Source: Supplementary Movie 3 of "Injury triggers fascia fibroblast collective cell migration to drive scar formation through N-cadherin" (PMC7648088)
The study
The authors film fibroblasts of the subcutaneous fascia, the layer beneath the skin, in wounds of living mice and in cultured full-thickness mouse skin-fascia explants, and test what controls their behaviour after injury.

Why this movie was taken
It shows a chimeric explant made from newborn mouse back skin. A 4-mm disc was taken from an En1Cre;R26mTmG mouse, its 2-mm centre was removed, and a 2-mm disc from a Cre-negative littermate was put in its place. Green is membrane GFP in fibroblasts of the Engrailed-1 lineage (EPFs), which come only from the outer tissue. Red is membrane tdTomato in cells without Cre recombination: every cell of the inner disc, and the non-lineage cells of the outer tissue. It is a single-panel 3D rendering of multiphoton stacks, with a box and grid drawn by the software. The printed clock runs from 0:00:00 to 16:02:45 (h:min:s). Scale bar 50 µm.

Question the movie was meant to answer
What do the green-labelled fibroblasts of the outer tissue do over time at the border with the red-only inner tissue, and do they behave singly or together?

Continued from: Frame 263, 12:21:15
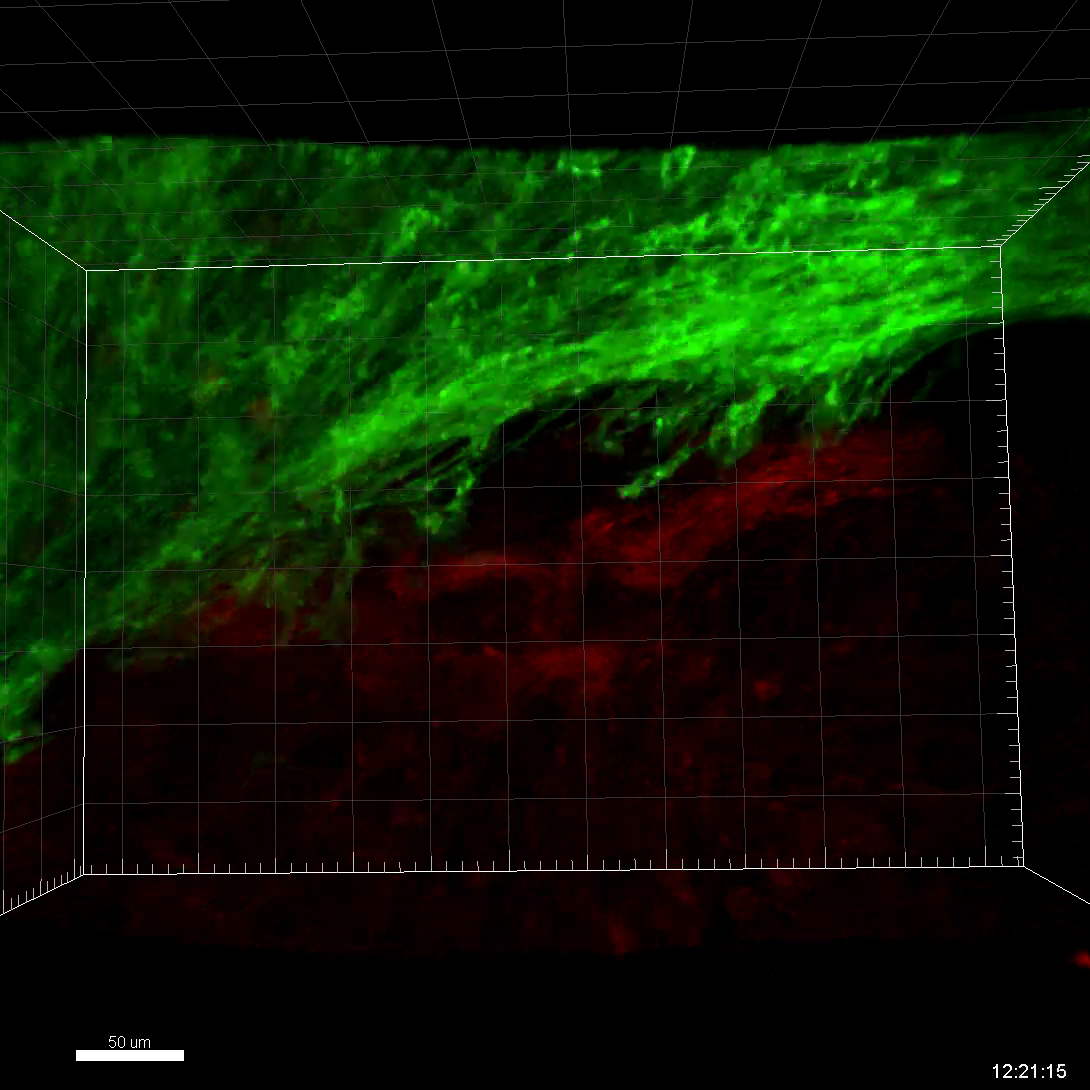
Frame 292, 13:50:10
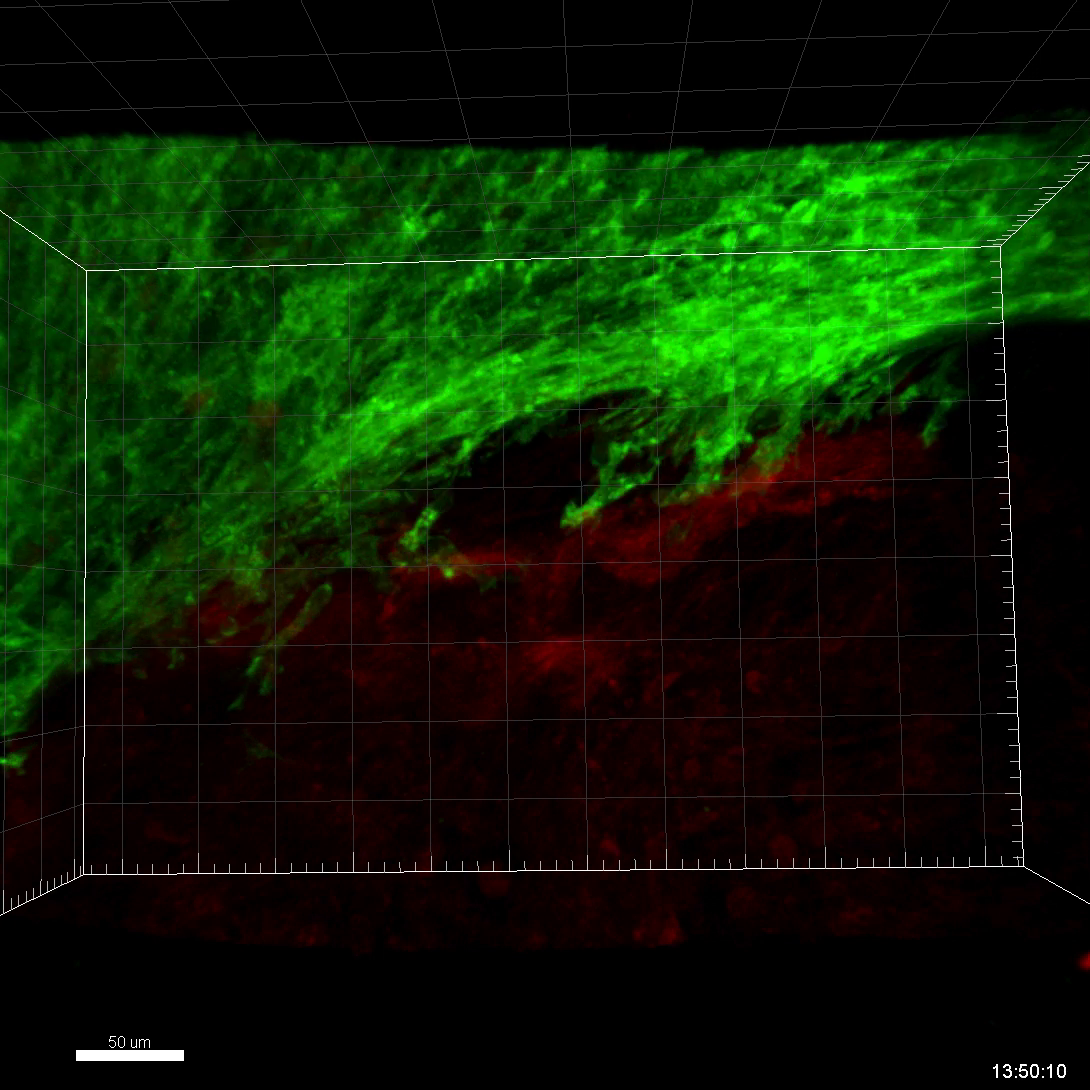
EPFs are now reaching the inner tissue along much of the border, mostly as clustered strands. The lead cell's tip moves fast until about 13:04, roughly 25 µm along the border and 12 µm inward, then stays at the tdTomato-positive edge while the cell shortens and thickens behind it. This suggests a firmer hold than its earlier failed probing. Beside it, neighbouring EPFs thicken into a nearly continuous fringe whose tips overlie that edge, and new processes emerge at the far end of the gap.

At the second cusp, the EPF group stays tethered to the rim through 13:34. By 13:50 that link is no longer resolved and GFP overlaps a tdTomato-positive strand, so some cells have probably released their rear and moved on, unless the tether left the sampled depth. Where the tissues already met, slender EPFs extend some 25–30 µm farther into the disc. Group invasion therefore includes some partly separate cells, while the dense rim hardly advances.

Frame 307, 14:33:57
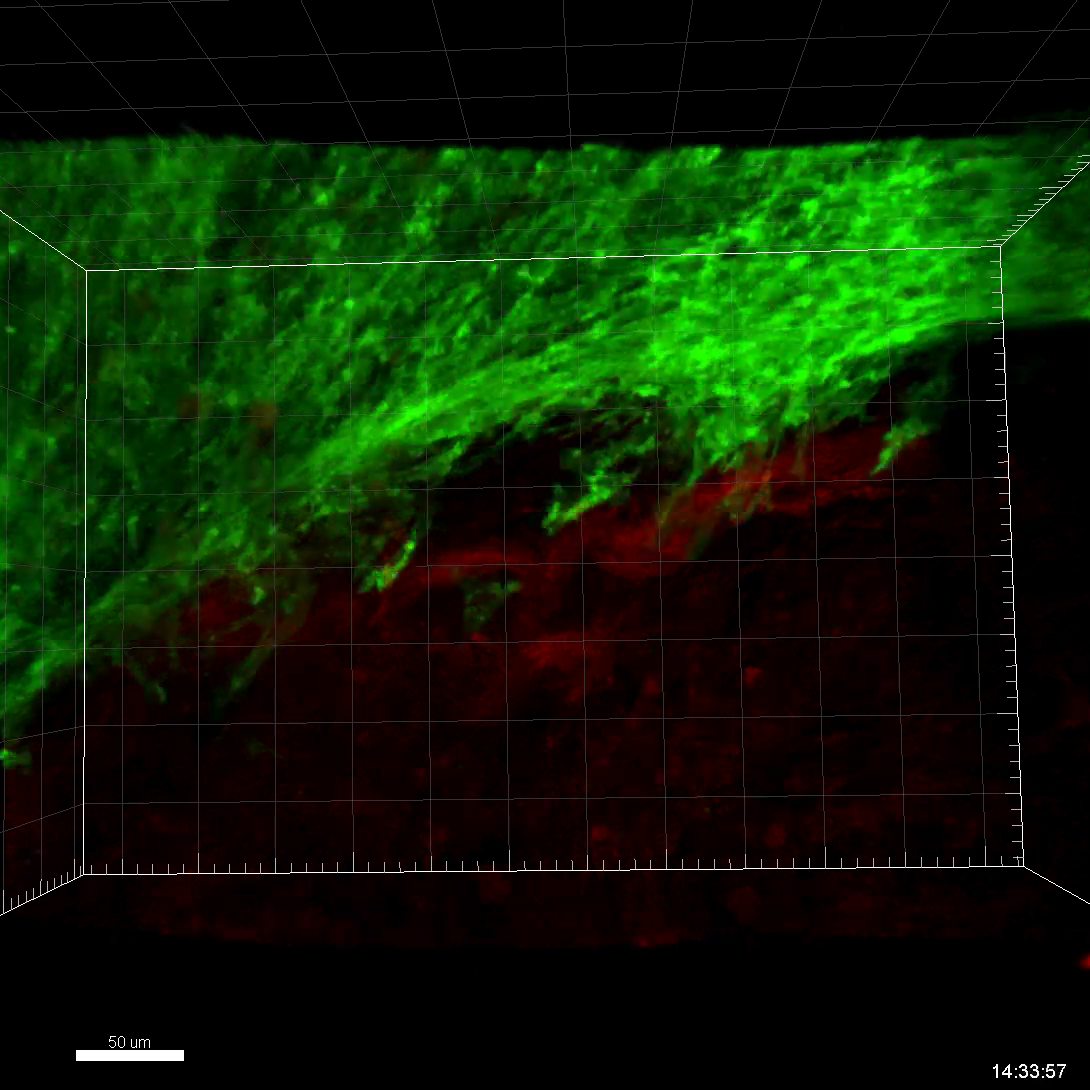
EPFs are now crossing onto the inner tissue, and some appear to travel as separate cells. The group released from the second cusp splits. One cell stretches into a spindle along the border, while the other passes beyond the tdTomato-positive strand it overlapped and ends about 15–20 µm deeper, with no resolved link to the rim. Inner-tissue landmarks barely move, so this is probably crawling rather than drift, and it supports the earlier rear release, although a tether outside the sampled depth remains possible.

The lead cell stretches into a smooth spindle by about 14:11, then shortens and becomes ragged by 14:33 while its tip hardly advances, another extension–contraction cycle. Beside it, neighbouring EPFs taper into thin strands lying over the tdTomato-positive edge, still continuous with the rim. At the far end of the gap, an EPF's tip moves roughly 25 µm obliquely inward in two similar steps, forking by 14:11 and becoming a bright, tapered front by 14:33, attached only by a faint, broad trail of GFP.

Invasion thus remains grouped in timing and place, with looser connections at its leading edge. The dense rim holds its position.

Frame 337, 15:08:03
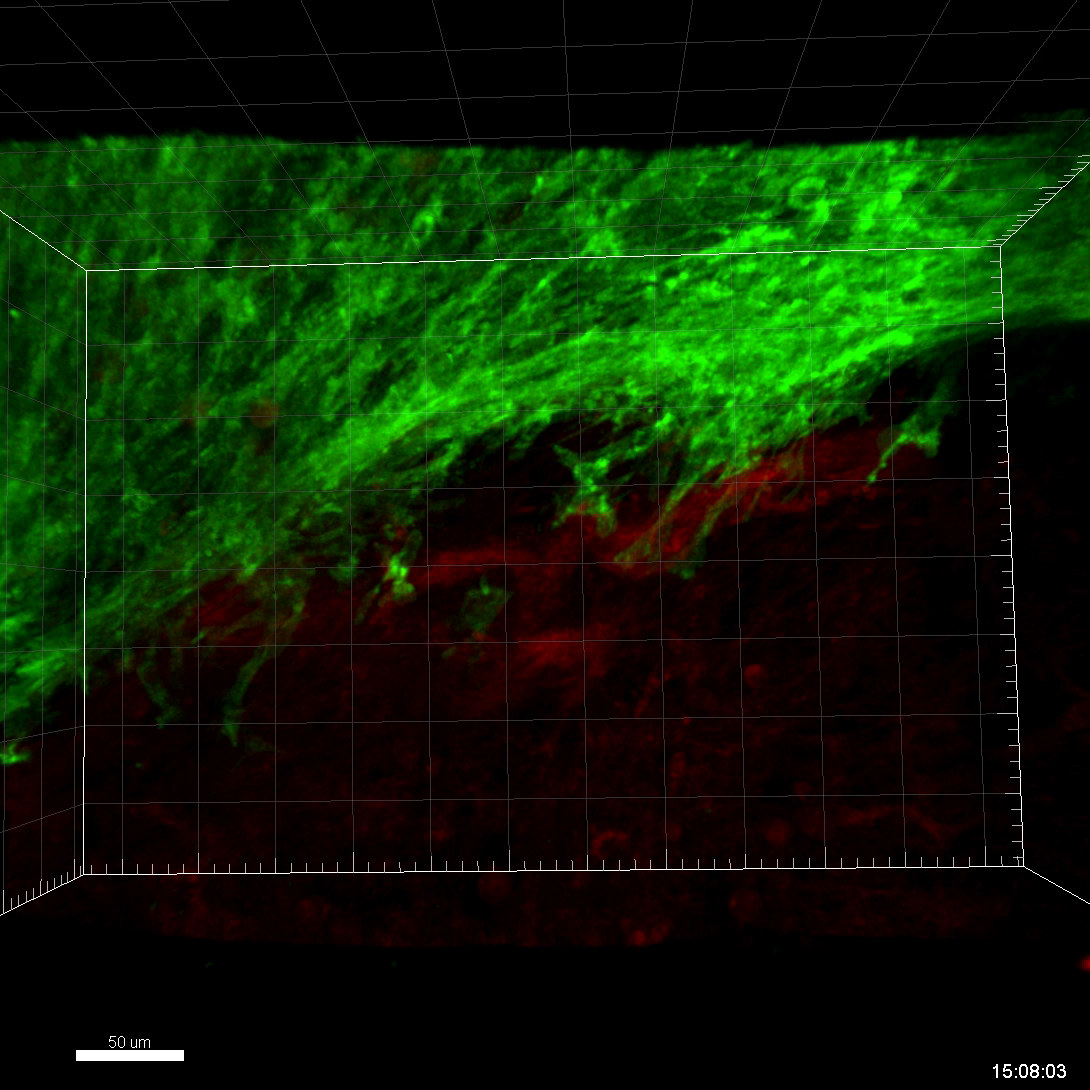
EPFs are now lengthening as a group over the inner tissue while the former lead cell redistributes itself. In the fringe, neighbouring strands reach farther along the tdTomato-positive edge, one tip gaining roughly 20 µm, and remain continuous with the rim. Where the tissues already met, slender EPFs extend another 10–15 µm. Inner landmarks stay put, so this is probably crawling.

The lead cell becomes compact and star-shaped, with several processes front and rear. Its thick leading process is replaced by a thin one whose end lies only about 6 µm short of the old tip, and a second, broader foot appears toward the fringe. The cell has therefore not abandoned its forward position; it has probably loosened one grip and is testing another direction. The spindle released from the second cusp also shortens; the deeper cell spreads but barely advances.

All of this change arrives in a single new view at 14:55, about 22 minutes after the last, so its synchrony across sites says nothing about coordination between the cells. At the far end, the EPF's link toward the rim is now clearer, favouring tethered advance.

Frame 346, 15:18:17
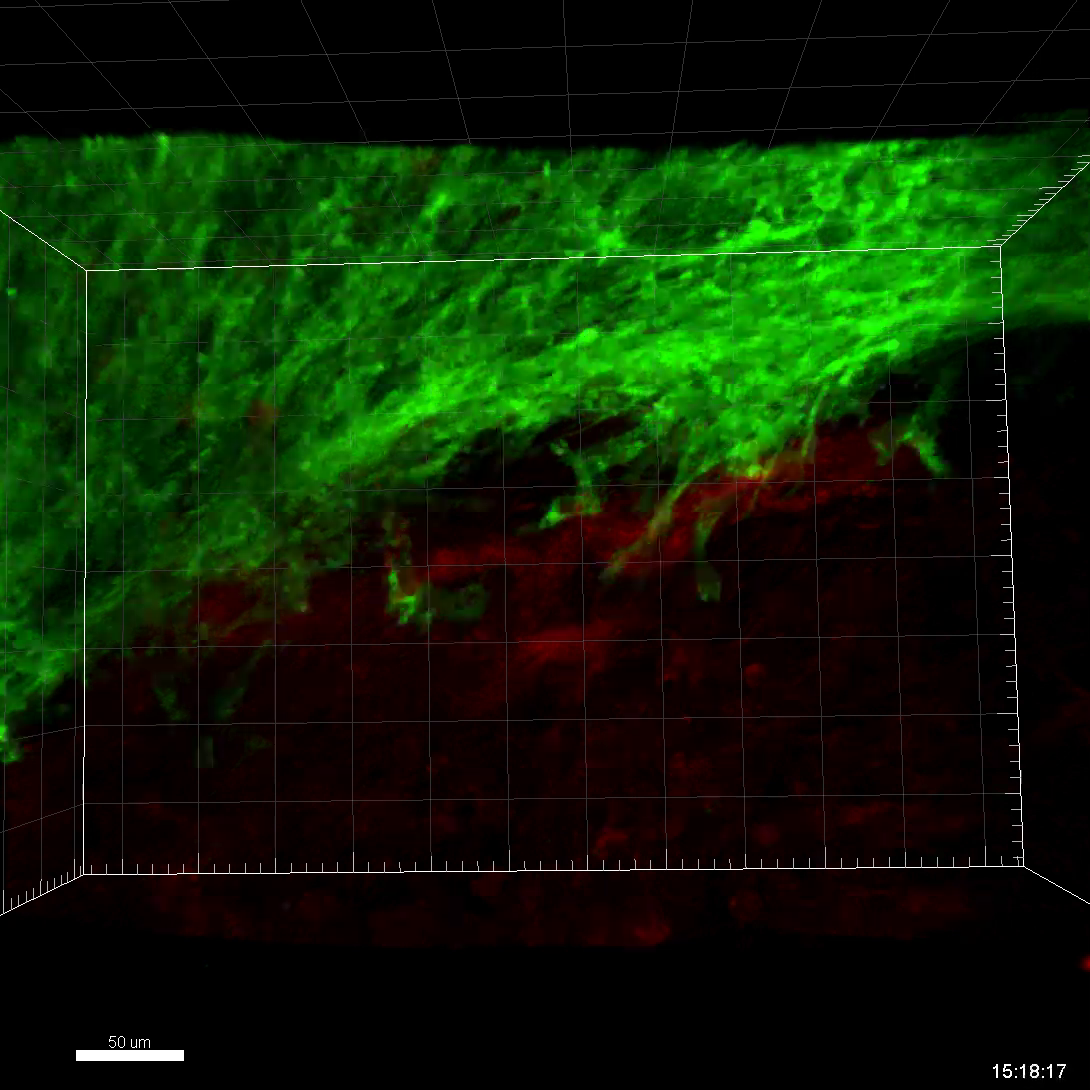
EPFs keep exploring the inner tissue as neighbours, each swapping some processes for others rather than advancing steadily. In the fringe, two strands still continuous with the rim reach roughly 8–15 µm farther over the tdTomato-positive edge, and one ends in a broad foot, probably a spread adhesive tip. The former lead cell loses its foot nearest the fringe and consolidates into one bright process directed along the border, so its star shape was a brief re-probing phase. The far-end EPF likewise withdraws its slender leading process and extends another at an angle to it.

The two cells released from the second cusp come together: the brighter one shifts about 15 µm inward, while the deeper one draws in its far end and now appears to touch it. Their separation at 14:33 was therefore not lasting, although overlap in depth could mimic contact.

Where the tissues already met, the foremost slender EPF pushes its tip about 14 µm deeper while its trailing part thins. The others keep their reach; their fainter look comes from heavy compression of this image, not retraction. The rim and inner landmarks stay put.

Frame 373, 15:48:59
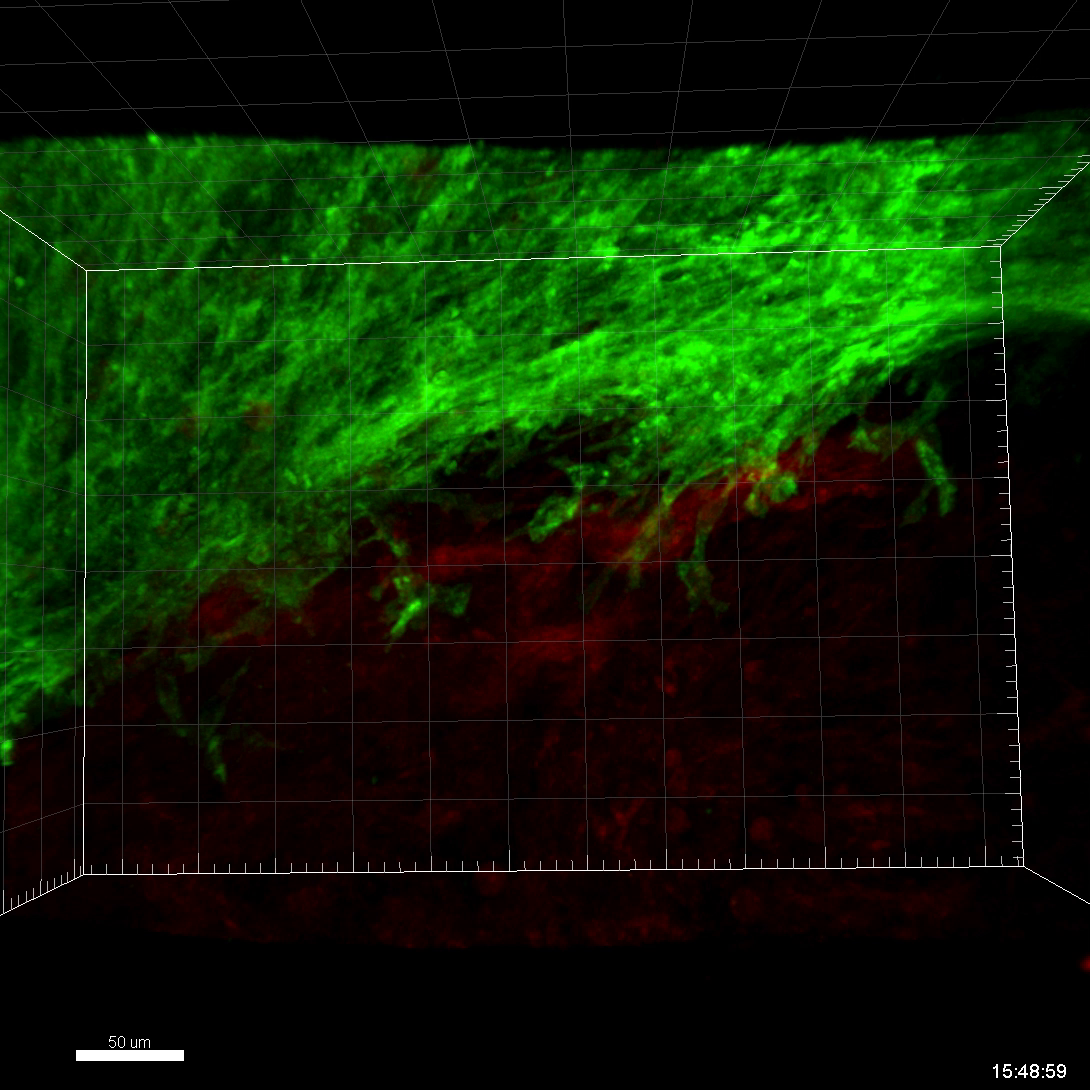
EPFs keep pushing into the inner tissue at several neighbouring sites, while the rim and tdTomato-positive landmarks stay nearly fixed, so this is probably crawling. The far-end EPF lengthens and its tip gains about 15–20 µm; fringe strands splay or fork at their tips, as if testing new grips, with one reaching about 10–15 µm farther. The bright cell from the second cusp sends a process 10–15 µm deeper, while its partner draws in and still appears to touch it. A thin strand now runs from this pair toward the rim, so their release may have been incomplete.

The former lead cell broadens without advancing. Beside the fringe, a lobed GFP-positive body replaces a thin strand over the tdTomato-positive edge, perhaps a cell that retracted and rounded up. Where the tissues already met, the foremost slender EPF moves its tip another 14 µm or so deeper.

Nearly all change falls between 15:38 and 15:44, where the only new view of the interval appears, so this is sparse sampling rather than a synchronised burst.

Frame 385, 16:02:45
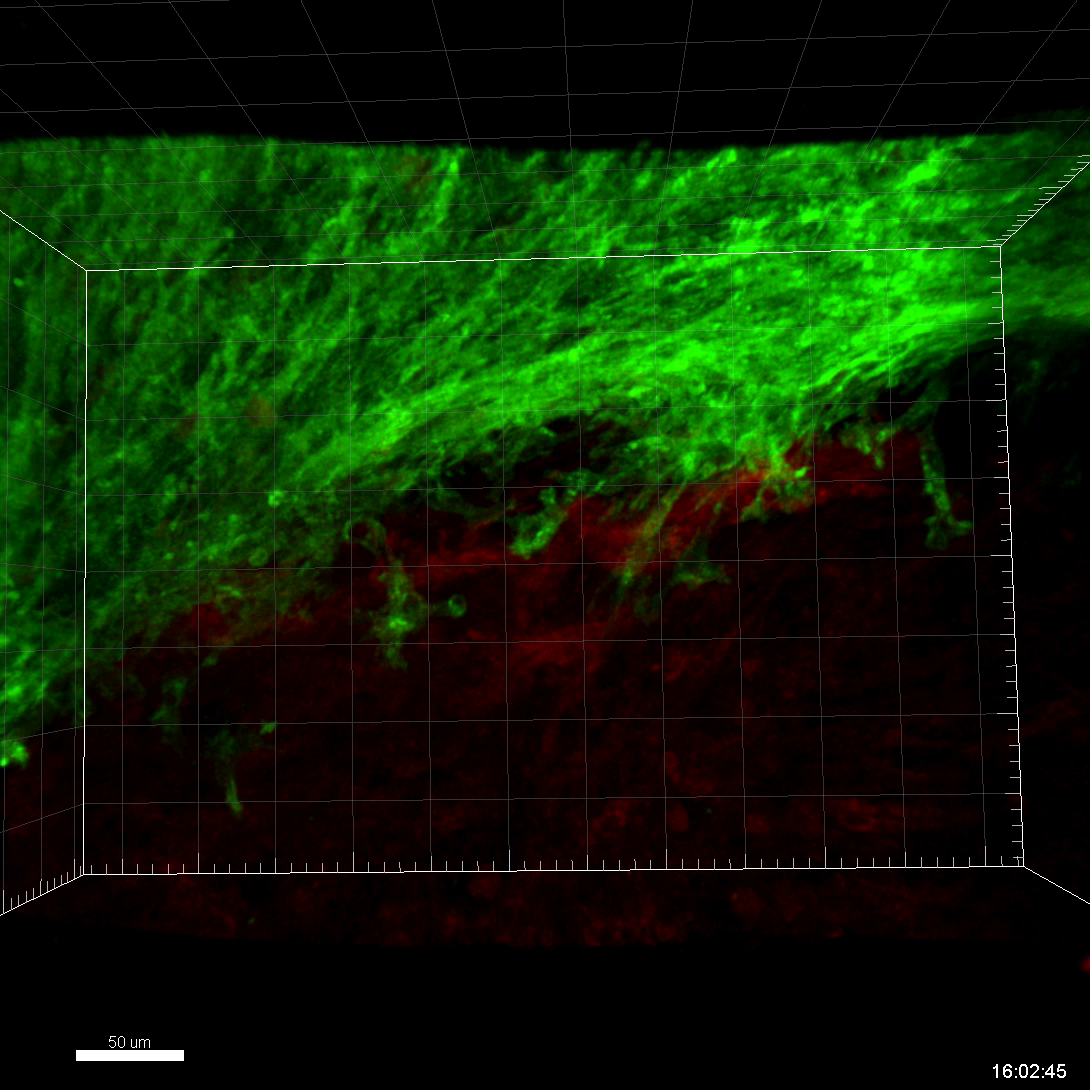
EPFs end the movie still invading as a ragged group of neighbours, each extending or retracting on its own cycle. The far-end EPF lengthens and forks, its tip about 15 µm deeper, and the leading slender EPF where the tissues already met gains a similar distance, though its link to the rim is no longer resolved. TdTomato-positive landmarks shift much less, so crawling probably explains most of this.

The bright cell from the second cusp reaches about 10 µm deeper while its partner shrinks to a rounded end on a thin connection, perhaps a retracting process. One fringe strand loses its visible stalk and its foot draws back roughly 15 µm. The lobed body beside the fringe has branched again, so any rounding up was brief.

Over sixteen hours, EPFs began protruding after a lag of about two to four hours, then crossed at many neighbouring sites, often tethered, while the dense rim barely advanced. This supports clustered invasion over scattered escape, but adhesion between cells and matrix pulling remain untested here.

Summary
Fascia fibroblasts move by extending processes, gripping matrix, contracting and releasing behind. Here, EPFs of the outer ring began crowded and aligned along the cut border (0:00). For almost two hours they showed no resolvable invasion; rim and inner disc only shifted together, roughly 11–16 µm toward the outer ring in steadily smaller steps, probably settling. A small GFP-positive body appeared off the rim at 1:52 and had become a branching, rim-attached tuft by 3:44. By 6:22, connected strands reached into the gap from two cusps. From about 7:15 a lead cell drew away, alternately stretching and shortening, while neighbours extended alongside; one of these neighbours first overlay the tdTomato-positive edge, at about 9:42. By 13:50 a fringe of EPFs overlapped that edge, and slender EPFs entered where the tissues already met. By 16:02, EPFs lay deeper in the inner disc at several sites, while the dense rim had hardly advanced. Front-line cells and strands therefore did the invading, probably along unlabelled matrix. Inner-tissue drift contributes to long displacements, so not all of it is crawling. New image volumes appear only about every 22 minutes, so stillness between them is not evidence and faster steps are unseen.

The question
EPFs cross the border into the inner tissue after a lag, at many neighbouring sites. The movie shows this crossing clearly: compare 0:45, without resolvable invasion, with 6:22, 13:50 and 16:02. Whether they behave singly or together is answered only partly. Connected strands at 6:22 and the fringe at 13:50 favour grouped, tethered invasion over scattered escape. Yet neighbours extend and retract on separate cycles, and some GFP-positive bodies at 16:02 have no resolved link to the rim. Nor does the whole front advance as a sheet. Continuous membrane GFP cannot prove adhesion, because touching or overlapping cells look alike, and shared matrix tracks could also group them.

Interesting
First, the inner tissue deforms: by 13:50, tdTomato-positive landmarks near the gap have travelled roughly 40–58 µm along the border, but those where the tissues already meet only about 20 µm, so the tissue between them has shortened. The sliding is fastest from about 4 to 8 h, before EPFs visibly overlie the edge across the gap, and slower afterwards. Pulling by cells arriving there is thus unlikely to have started it; traction where the tissues already met, swelling or settling remain possible. The displacement is fairly certain, its cause is not. Image collagen by second-harmonic generation, with and without myosin inhibition.

Second, the lead cell repeatedly stretches, shortens and re-probes while neighbours catch up. Leadership may be temporary, depending on local grip rather than a fixed leader type. I am moderately sure of the cycling, less of cell identity between views 22 minutes apart. Sparse multicolour labelling with faster imaging would test this.

Third, the rim withdraws by up to 15–20 µm before returning part of the way, and EPF alignment behind it dips by 3:44 and recovers by 6:22, to about its starting level along the thick rim. The border may be a tensioned bundle anchoring the invaders, but alignment alone does not show added tension. Laser-cut the rim, measure recoil, and see whether tethered strands retract or escape.

